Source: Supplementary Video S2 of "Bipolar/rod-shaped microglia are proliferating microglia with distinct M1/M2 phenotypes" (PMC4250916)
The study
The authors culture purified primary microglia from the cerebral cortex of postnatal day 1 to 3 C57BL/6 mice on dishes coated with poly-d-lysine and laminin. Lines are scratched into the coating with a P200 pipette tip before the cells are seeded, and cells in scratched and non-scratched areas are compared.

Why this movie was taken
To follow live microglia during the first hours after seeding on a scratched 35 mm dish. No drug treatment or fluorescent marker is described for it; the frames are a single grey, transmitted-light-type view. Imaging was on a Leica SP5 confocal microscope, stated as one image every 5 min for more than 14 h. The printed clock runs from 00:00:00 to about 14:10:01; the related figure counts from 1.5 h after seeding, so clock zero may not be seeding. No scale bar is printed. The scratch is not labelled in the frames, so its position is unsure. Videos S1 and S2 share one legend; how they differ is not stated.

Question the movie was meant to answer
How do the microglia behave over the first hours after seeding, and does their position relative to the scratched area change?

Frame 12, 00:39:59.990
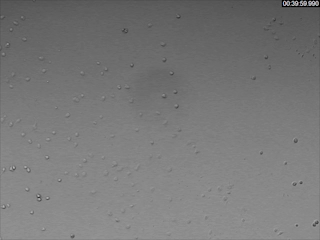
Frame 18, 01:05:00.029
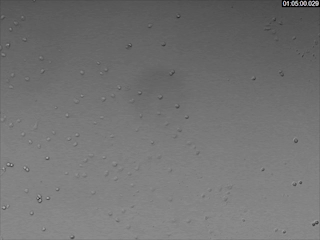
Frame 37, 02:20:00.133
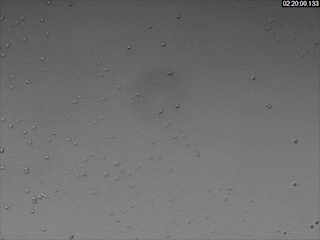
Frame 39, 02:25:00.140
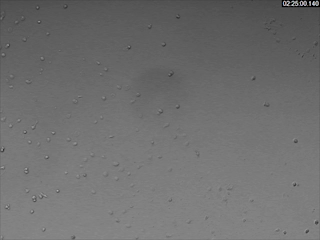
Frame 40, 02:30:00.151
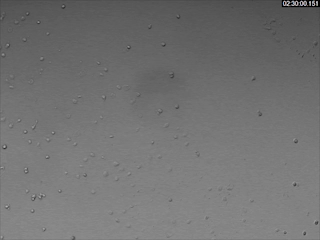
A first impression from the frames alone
Tall microglia turn into smooth, static pale rings one by one. Seen: refractile cells lose contrast in place, often between two images, and become smooth rings at most about half as wide again that then stay unchanged for hours. Known: living spread microglia normally keep ruffling their edges, and membrane rupture lowers a cell's optical density. Inference: much of what looks like settling or flattening is probably lytic death, so the quiet final population may be mostly non-viable. This changes how the movie should be used as evidence about adhesion or migration.

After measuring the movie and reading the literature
Filmed brain immune cells fade, probably dying
In a film meant to show microglia migrating to a scratch, at least 47 bright cells or cell pieces suddenly fade in place and almost never recover, probably because they burst, and four of the five cells the paper plots are among those that fade.

What is untested comes first: there is no viability dye and no non-imaged control, so rupture and its cause are inferred, and fine edge ruffling cannot be resolved at 320 by 240 pixels.

The first reader's observation holds. Bright microglia lose contrast one at a time and in place. A tracker flagged 56 such fades; by eye 47 are convincing, 6 doubtful and 3 are moving cells. Contrast falls to 0.41, with a median 96% of the drop inside two frames. In a looser, unchecked set, 71 of 79 remnants hold position for three hours and one regains contrast; radius rises about 19%. Roughly half of the convincing events leave a clear ring, the others lobed or faint remnants. Neighbours fade at different times in stable images, so focus, lamp and drift are excluded.

Two additions matter. Many cells round up, bead or fragment and brighten before fading, the opposite of simple settling and similar to an apoptosis-like phase followed by rupture, as described with death reporters in other cells. And with noise matched, shape is steadier after fading than before in 42 of 48 events, although an earlier unmatched test was weak (21 of 31).

Some evidence points the other way. One pale pair travelled about 20 pixels after its second cell faded, so pale does not strictly mean immobile. Spread cells early in the movie are pale too. A template test showed no contrast drop, because it mixed in pale objects. Video S1 has clear fades by eye, but its automated count is too contaminated to confirm them.

I judge lytic death 0.85 likely for most of the 47. I do not claim that most cells in the field died: the tracks are not a cell count, and pale objects present from the start were not scored. The reader's 'mostly non-viable' population is therefore plausible but not shown.

The paper does not describe this in the passages, figures and supplement that I read. Figure 3 is a crop of this movie. Of its five plotted cells, four fade: red just after reaching the line, green about four hours after arriving, and yellow and magenta before their end point; blue stays bright. Red and blue did move while bright, so displacement of intact cells is real. The 15.5 h positions should not be taken as proof of living colonisation. The biology is ordinary; the value is a caution about one figure.

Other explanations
1. Live flattening: 0.10. For: live spread cells early in the movie are also pale; a pale pair moves. Against: drop mostly within two frames, many cells round up first, radius up only 19%, 1 of 79 recovers, shape steadier afterwards.
2. Focus, lamp or codec change: below 0.03. Against: asynchronous neighbours, flat noise, small drift. Blended and repeated frames blur timing by about one interval.
3. Detachment leaving a footprint or fragment: 0.05-0.1 for single events. For: 8 tracks vanish and many remnants are small or very faint. Against: remnants commonly keep cell size and place.
4. Engulfment by a neighbour: under 0.05; most events are isolated.
5. The moving pale pair: passive drift or towing of dead cells 0.6, live crawling 0.4. For passive: fixed pair geometry, little change of pace across the fade. Against: other cells move in other directions, so no uniform flow.

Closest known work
Nearest opened: PMC6994697, label-free phase imaging of dying prostate lines. Same: blebbing or swelling, then abrupt mass loss at rupture. Different: drug-induced, dyes as reference, not microglia. Left as new: only that a published microglial migration movie and its Figure 3 tracks contain such events.
Also opened: PMC4917827 and PMC5415568, same group, cite these movies as migration; passages returned do not mention death of filmed cells.
Abstracts only: PMC5216131, PMC9047449, PMC12384366, secondary necrosis and label-free death; PMC8718804 and PMC13328156, light affects motility or viability in other cells; PMC11524473, necroptotic microglial debris in zebrafish.

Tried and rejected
Template lock-in on final objects: contrast ratio 0.98, no drop; it is dominated by objects already pale or small, so it failed to find cases visible by eye and is not used. Frame-to-frame change: 1.27 before, 1.18 after, 65% lower; weak. Hourly persistence of position: rises 0.67 to 0.82 in S2 but also 0.47 to 0.83 in S1, so not specific. Unmatched shape test: 21 of 31, weak, replaced by the noise-matched test. Automated S1 counts: too contaminated for a rate. Automatic tracking of the Figure 3 red cell jumped to the yellow/magenta pair; image strips and the event list were used. 'Most refractile cells die' was dropped: 47 convincing fades among 124 tracks, which are not cells.

